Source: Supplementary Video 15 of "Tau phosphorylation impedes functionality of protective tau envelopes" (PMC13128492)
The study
The authors use purified proteins and cultured cells to ask how phosphorylation of tau, a microtubule-associated protein, affects cooperative tau layers on microtubules ("envelopes") and how microtubules respond to the severing enzyme katanin.

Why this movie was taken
It is a cell-free TIRF microscopy assay. Two kinds of microtubule made from pig brain tubulin are fixed to a coverslip: GMPCPP microtubules, a lattice on which tau does not form envelopes, and taxol-stabilized microtubules, on which it can. Both carry a similar density of phosphorylated human tau (120 nM, made in insect cells, mCherry-tagged, magenta). Katanin-GFP (500 nM, yellow) is added with tau kept in solution; the video caption puts this at t = 0 min, the figure legend at 40 s. Microtubules are seen here through their tau signal. The frames do not label which microtubule is which type. Single panel; printed clock 00:00 to 10:00 min, 121 frames (about 5 s apart if evenly spaced). Scale bar 2 µm.

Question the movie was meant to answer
What happens to each of the two types of tau-covered microtubule over time after katanin is added?

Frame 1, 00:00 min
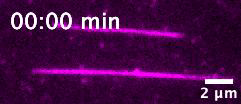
Two stabilized microtubules lie on the coverslip, each a hollow tube of tubulin dimers coated with phosphorylated mCherry-tau. Tau binds along the outer surface, and molecules on the lattice exchange with the 120 nM tau in solution. In other work, tau on a taxol lattice can bind cooperatively, forming a cohesive envelope that locally compacts the tubulin spacing. The GMPCPP lattice stays extended and resists this, so tau binds it without forming an envelope. Katanin is an AAA ATPase thought to assemble into hexamers, grip tubulin's C-terminal tails and pull dimers out using ATP, until the wall fails. Because tau density is similar on the two lattices, the assay asks whether protection comes from the amount of bound tau or from its cooperative organization.

For now both microtubules appear intact: tau runs along each without a clear gap, although the clock hides part of the shorter one. The longer one carries a small tau-rich spot near its middle and fades toward one end. No katanin-GFP is evident on either, so enzyme has probably not yet accumulated. Similar tau brightness does not reveal which is GMPCPP or whether an envelope exists. Later tau gaps would suggest cutting, but tau loss alone could look similar.

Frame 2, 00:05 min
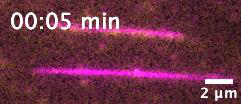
Katanin-GFP is now detectable and already favours one microtubule. Its signal lies along much of the shorter one, slightly offset from tau probably because the two colour channels are imperfectly aligned, while the longer one shows little enzyme above background. A grainy signal also rises across the field, as expected from free katanin in solution, although a change in GFP recording or display could contribute. The frames therefore cannot date the enzyme's arrival precisely.

Both microtubules share the same solution, so the difference probably reflects access to their surfaces. Katanin may reach tubulin tails between independently bound tau molecules on the shorter microtubule, while a cohesive envelope excludes it from the longer one. That would make the shorter one GMPCPP and the longer one taxol-stabilized, a tentative assignment because lattice type could itself affect binding. Tau remains continuous on both visible stretches, so binding is seen here but severing is not.

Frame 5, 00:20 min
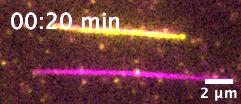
Katanin is rapidly loading onto the shorter microtubule while staying almost entirely off the wall of the longer one. By 00:10 the enzyme sits in scattered patches along the shorter lattice, and by 00:20 these have merged into a strong, nearly continuous coat reaching the visible tip. Sharper focus after 00:05 helps resolve the patches, but cannot explain a rise confined to one microtubule. Patchy loading fits katanin landing on exposed tubulin tails and perhaps recruiting more subunits as it oligomerizes, though random arrivals could look similar.

Tau fades beneath this coat, by about a third along the shorter lattice and more near its tip, while tau along most of the longer one does not change. Katanin may be displacing it, although the intense GFP signal makes the amount uncertain. The visible shorter lattice has no clear gap, so binding precedes any resolvable cut.

The longer microtubule keeps continuous tau. Katanin is evident at its tau-rich spot and, faintly, at the very tip of its brighter end, where a lattice end could expose tubulin. A wall left free of enzyme strengthens the idea that an envelope shields it, without proving it.

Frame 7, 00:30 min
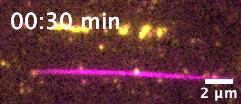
Katanin is now cutting the shorter microtubule apart, only about 10 s after coating it. By 00:25 the lattice has a gap partway along, has lost roughly 1.6 µm from its visible tip and is bent at the new end. By 00:30 one longer stretch and three short, katanin-rich pieces remain. One piece has swung out of line with the original axis, so the wall has physically broken; katanin or tau simply unbinding would not rotate a segment. Probably many hexamers extracted dimers at once, until damage outran the lattice's strength at several sites. The missing stretches may have been dismantled or may have detached and drifted away, which 5 s sampling cannot separate.

The longer microtubule, in the same solution, keeps an unbroken tau layer. Katanin stays at its central spot and is now clearly strengthening at the tip of its brighter end, where tau is beginning to dim. An envelope boundary or open lattice end could leave tubulin exposed there. The spared wall supports the shorter one being GMPCPP, though lattice type itself could still contribute.

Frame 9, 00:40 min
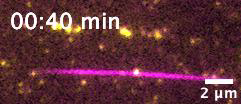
Katanin is now consuming the fragments of the shorter microtubule. The stretch that was still longest at 00:30 has kinked and split into about three pieces by 00:35, so cutting continues within severed lattice. The swung-out segment, about 1 µm long at 00:30, is shorter at 00:35 and gone by 00:40, and the outermost piece dims. Shrinking before vanishing favours dismantling, with dimers probably lost from freshly exposed ends as well as pulled out by katanin, although tilting out of the thin illuminated layer or detachment could look similar. Katanin-GFP disappears along with each piece, as expected if it stays concentrated only where lattice remains. The next piece inward persists but has rotated, so it is probably held by few surface attachments.

The longer microtubule remains unbroken, but its brighter end is now under pressure. Katanin at that tip has grown steadily since 00:25 and is strongest at 00:40, while tau fades over the outermost 2 µm, most at the tip and less inward. Katanin may be attacking the exposed end and displacing tau, or the terminal stretch may be lifting out of the illuminated layer. The rest of the wall keeps its tau, with katanin mainly at the central spot.

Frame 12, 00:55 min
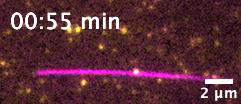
Katanin has almost finished destroying the shorter microtubule. The piece nearest the clock digits is largely gone by 00:45, the outermost one fades into scattered dim spots, and the piece between them shrinks to a weak dot by 00:55. What remains is a few compact katanin spots with little visible tau. They may mark tubulin stubs at surface attachments, or katanin left on the glass, so GFP no longer reliably reports lattice.

The longer microtubule stays continuous but has lost its outermost 0.3 to 0.4 µm. Between 00:40 and 00:45 most of the katanin at that tip disappears, and tau returns to full strength along the terminal stretch, ending at a sharp boundary further in. A faint katanin spot stays behind on the glass where the tip had been. Katanin probably helped trim or release this end, because it gathered there first, but spontaneous loss is not excluded. Such sudden recovery of tau suggests the stretch had partly lifted and then settled, though tau rebinding from solution is also possible.

The katanin at the central spot has still produced no cut. Its centre lies about 0.2 µm to one side of the lattice axis, so much of it may sit beside the wall rather than on it.

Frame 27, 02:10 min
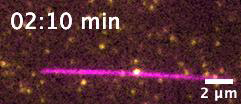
Katanin has all but cleared the shorter microtubule, while the longer one survives more than a minute further with its tau layer unbroken. The bright katanin spots left along the shorter track mostly fade by about 01:30, probably as tubulin stubs dissolve or enzyme unbinds or bleaches. The scattered spots that persist or reappear look like katanin on the glass.

On the longer microtubule, the end trimmed at 00:45 retreats by another 0.2 to 0.3 µm, mostly after 01:20, and its tip is dimmer at 02:10. The spot left at the old tip position flickers but does not follow the retreating end, and no katanin gathers at the new one. Slow loss of tubulin from the exposed tip fits, with katanin possibly helping, but tau retraction could look the same. In other work, taxol microtubules lose little polymer from their ends without katanin, and katanin speeds end loss as well as severing (PMC6618852). Tau toward the opposite end weakens somewhat, though it fluctuates there.

Katanin grows stronger at the central spot, and a faint second spot about 1 µm along the lattice comes and goes, yet no gap opens. The envelope probably limits spread along the wall.

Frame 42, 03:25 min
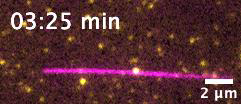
The longer microtubule keeps resisting katanin, and its tau layer stays continuous for another 75 s, several times longer than the shorter one took to be cut. The tau-rich end that was already retreating shortens by another 0.2 µm or slightly more, so loss of tubulin or tau there is slow, gradual and confined to the tip.

Katanin stays concentrated at the central spot without opening a gap or bending the lattice. The faint second spot beside it dims after about 03:00, which weakens the idea that the central spot is seeding invasion. A new weak katanin spot appears abruptly at 02:30 about 4 µm from the central one, toward the tau-rich end, and persists. It lies on or next to the wall but neither spreads nor opens a gap, so single landings do not start the coating seen on the shorter microtubule. The central enzyme may be held in an aggregate beside the wall, be too sparse on the wall to cut it, or be balanced by a still-cohesive envelope.

Spots on the glass still fluctuate, so katanin-GFP probably remains in solution, but with the susceptible microtubule gone, nothing here shows that the enzyme is still fully active.

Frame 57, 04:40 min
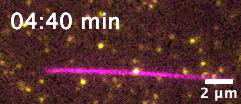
The longer microtubule is losing material slowly from one end while its wall holds against katanin everywhere else. The tau-rich end shortens by roughly another 0.3 µm, a little more of it after 04:00, which keeps its average retreat since 00:45 near 0.2 µm per minute. Katanin does not visibly build up at this tip, so dimers may simply be leaving an exposed end, perhaps helped by enzyme too sparse or brief to see. Tau withdrawing from lattice that remains is possible, but bare tubulin there would be expected to recruit katanin as the shorter microtubule did, and none gathers.

Katanin at the central spot still opens no gap, after more than four minutes, and neither does the weaker spot that appeared at 02:30. Near the opposite, fainter end, tau looks dimmer and several katanin spots flicker on or beside the lattice, one brightening at 04:40. They may be glass-bound, but if they spread along the wall, this weakly covered stretch would be a likely site of attack.

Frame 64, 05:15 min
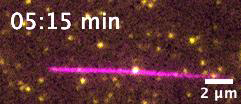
The tau-covered microtubule holds for another 35 s, and the weak stretch I flagged at 04:40 is not giving way. Katanin spots near the fainter end neither spread along the wall nor merge into a coat. The one nearer the middle dims by 05:15, the outermost persists, and tau still runs past both. Enzyme probably lands there briefly or sits on the adjacent glass, without the cooperative loading that preceded cutting on the shorter microtubule.

The tau-rich end loses only about 0.1 µm, in the same direction as before. From about 05:05 a faint katanin spot appears roughly 0.4 µm inside this tip. It may be enzyme on the wall or on the glass beneath it, and tau continues past it. Slow dimer loss from an exposed end remains the simplest reading, and nothing here shows that katanin drives it.

The central spot stays bright, with no gap or bend. Its strong katanin-GFP signal therefore still does not translate into severing, consistent with an aggregate lying beside the wall or with enzyme unable to engage enough tubulin tails.

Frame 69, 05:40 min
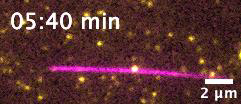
The tau-covered microtubule barely changes over these 25 s, so its resistance to katanin continues. Tau still runs unbroken along the wall, and katanin at the central spot has opened no gap or bend. Near the fainter end, the outermost katanin spot persists while the one nearer the middle becomes weak and diffuse, and neither spreads into a coat. Enzyme reaching this stretch therefore still fails to load in the way that preceded cutting on the shorter microtubule.

Once slight stage drift is allowed for, the tau-rich end has lost about another 0.2 µm, a little faster than its earlier average. The faint katanin spot seen inside this tip since about 05:05 stays where it was, and the retreating tip has closed to about 0.2 to 0.3 µm from it. The enzyme is therefore not riding on the end; it is fixed to the glass or to one place on the lattice. Katanin acting from there could assist the loss, but this end was already retreating before the spot appeared, so spontaneous dimer loss remains sufficient.

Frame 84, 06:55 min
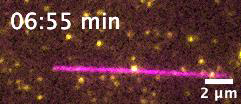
The tau-covered microtubule keeps its wall intact while its tau-rich end slows down. Allowing for slight drift, this end loses 0.2 to 0.3 µm, about half of it by 06:05, and moves only slowly over the next 50 s. The slowing coincides with the tip reaching the faint katanin spot seen inside it since 05:05, which stays in place and does not clearly strengthen as the end arrives.

One guess is that this spot marks a surface attachment that holds the last rows of dimers; better local binding of tau or taxol could also slow loss, and I cannot tell these apart. If katanin there were actively dismantling the end, retreat should have quickened rather than slowed, so sustained enzyme-driven loss at the tip is not supported.

Toward the opposite end, tau fluctuates and looks fuller at 06:55, which argues against progressive loss there. Katanin spots there flicker without spreading, and the central one still opens no gap, so limited enzyme near the wall remains insufficient for visible severing.

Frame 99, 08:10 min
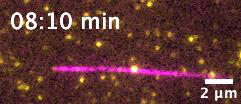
The tau-covered microtubule now kinks and probably starts to fail partway between the tau-rich end and the central katanin spot, the first clear change within its body. The wall runs straight there through about 07:35, but from 07:40 its two sides sit about 0.1 µm out of line, tilted by a few degrees, and the offset persists through 08:10. At the same moment tau dims by about a third beside the kink, less further in, over roughly 2 µm on the central-spot side, and partly recovers by 08:10. A wall that has cracked, with one side lifting out of the illuminated layer, would explain both changes; tau simply leaving a loosened envelope would dim the stretch but should not bend it. Residual tau spans the kink, so a complete break is not resolved. No katanin coat or spot is detectable there, so enzyme has not visibly caused the failure; a wider gap or katanin influx would indicate failing protection.

The tau-rich tip holds its position, resting at the stationary katanin spot it reached earlier. That spot persists without driving measurable shortening.

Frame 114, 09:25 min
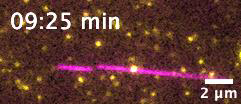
The long-resistant microtubule has now broken visibly, about eight minutes after the shorter one was cut within half a minute. At the kink that formed around 07:40 a narrow gap opens by 08:20, the offset between the two sides roughly doubles to about 0.2 µm, and the outer segment, about 3 µm long, tilts out of line. Katanin may have severed it with too few molecules to see, or a strained, defective wall may have failed by itself; no enzyme coat or spot was detected at the site.

Tau is largely bright again right up to the break on the inner segment, so its earlier dimming probably came from that loosened end lifting out of the illuminated layer before settling, rather than from losing its envelope.

Unlike the shorter microtubule's fragments, both pieces keep dense tau and attract little katanin. The gap widens only to between 0.3 and 0.4 µm, with both new ends retreating by similar amounts. The old tip also resumes its retreat, losing 0.2 to 0.3 µm and leaving the stationary katanin spot behind, which shows that this enzyme sat on the glass or on material left there. Protection therefore seems to survive the break, while exposed ends erode slowly. The central katanin spot has still produced no cut.

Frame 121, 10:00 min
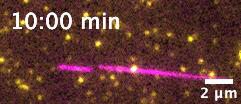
Both pieces of the broken microtubule keep a dense tau coat to the end of the movie, so protection outlasts the break. The gap widens by only about 0.1 µm, mostly at the inner segment's new end. Any loss of tubulin there is slow, unlike the shorter microtubule's fragments, which vanished within tens of seconds.

The faint katanin spots on or beside the inner segment, including the one about 1 µm from the central spot, are long-standing and still flicker without forming a coat or opening a second gap. The central spot, centred slightly to the side of the lattice, has also produced no cut.

Over ten minutes, one microtubule loaded katanin and was largely destroyed within a minute, while the other mostly excluded it, eroded slowly from its one clearly visible end and broke once. If tau density was similar, cooperative envelope organization probably matters more than tau amount. The shorter one is therefore probably GMPCPP and the longer one taxol-stabilized, but this pair alone cannot exclude a direct effect of lattice type.

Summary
Katanin must reach tubulin tails to sever the microtubule wall, and phosphorylated tau can hinder this, probably when organized as an envelope. The two microtubules shared one solution but had different fates. Katanin-GFP appeared on the shorter one by 00:05, so enzyme was present well before the legend's 40 s if the clock is correct. It formed a nearly continuous coat by 00:20 and broke the wall from 00:25. The fragments shrank or vanished, leaving little visible tau by 00:55.

The longer microtubule kept dense tau and no coat ever formed on its wall; katanin stayed in a few fixed spots, the brightest near its middle. Its tau-rich end receded by about 2 µm over ten minutes. The first 0.3 to 0.4 µm went by 00:45, after katanin had gathered at the tip and tau there had faded; the rest went at about 0.2 µm per minute on average, with no enzyme moving with the end. The wall kinked around 07:40 and a gap was visible by 08:20, without a preceding enzyme coat. Both pieces kept dense tau to 10:00. The envelope was not seen directly; katanin exclusion is the evidence for it.

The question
The movie partly answers it. One tau-covered microtubule was rapidly coated and destroyed (00:05 to 00:55; compare 00:00 with 00:40). The other remained unbroken until about 07:40 to 08:20 (00:40, 03:25, 06:55), eroded slowly, and broke once, both pieces persisting at 10:00. These contrasting fates are clear. Their assignment is inferred: the vulnerable one is probably GMPCPP, where tau forms no envelope in other work (PMC13619133), and the resistant one taxol-stabilized. If so, similar tau density alone does not protect. The authors' matching movie with dephosphorylated tau (Video 16) shows the same split, with the protected microtubule losing about 1.5 µm from one end in ten minutes. One unlabelled pair cannot confirm lattice identity, separate envelope from lattice effects, or show how typical these times are. No matched katanin-free control is shown, so slow erosion and the late break cannot be credited to katanin.

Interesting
First, the resistant microtubule's end is weaker than its wall. Katanin collected at the tip before the first loss, but later retreat had no enzyme moving with the end and slowed as the tip reached a stationary katanin spot, which it later left behind on the surface. Recession is sure; tubulin loss, katanin's role and an attachment at that spot are not. Taxol microtubules lose little from their ends without katanin, which speeds end loss (PMC6618852). Test with labelled tubulin, polarity marks, and katanin-free or ATPase-dead controls.

Second, bright katanin stays at the central spot for over nine minutes without a visible cut. Its centre lies about 0.2 µm off the lattice axis, so it may be an aggregate beside the wall rather than enzyme engaged on it. Persistence and offset are measured, the cause unknown. Single-molecule dwell times, photobleaching recovery and electron microscopy of the spot could distinguish these.

Third, the wall kinked about 40 s before a gap opened, and the break did not trigger katanin loading; both pieces survive at least 100 s. Tau may keep protecting new ends, provided katanin remains active. Survival is clear, the mechanism a guess. Laser-cut enveloped and non-enveloped microtubules with katanin present, then add fresh GMPCPP microtubules to check activity.

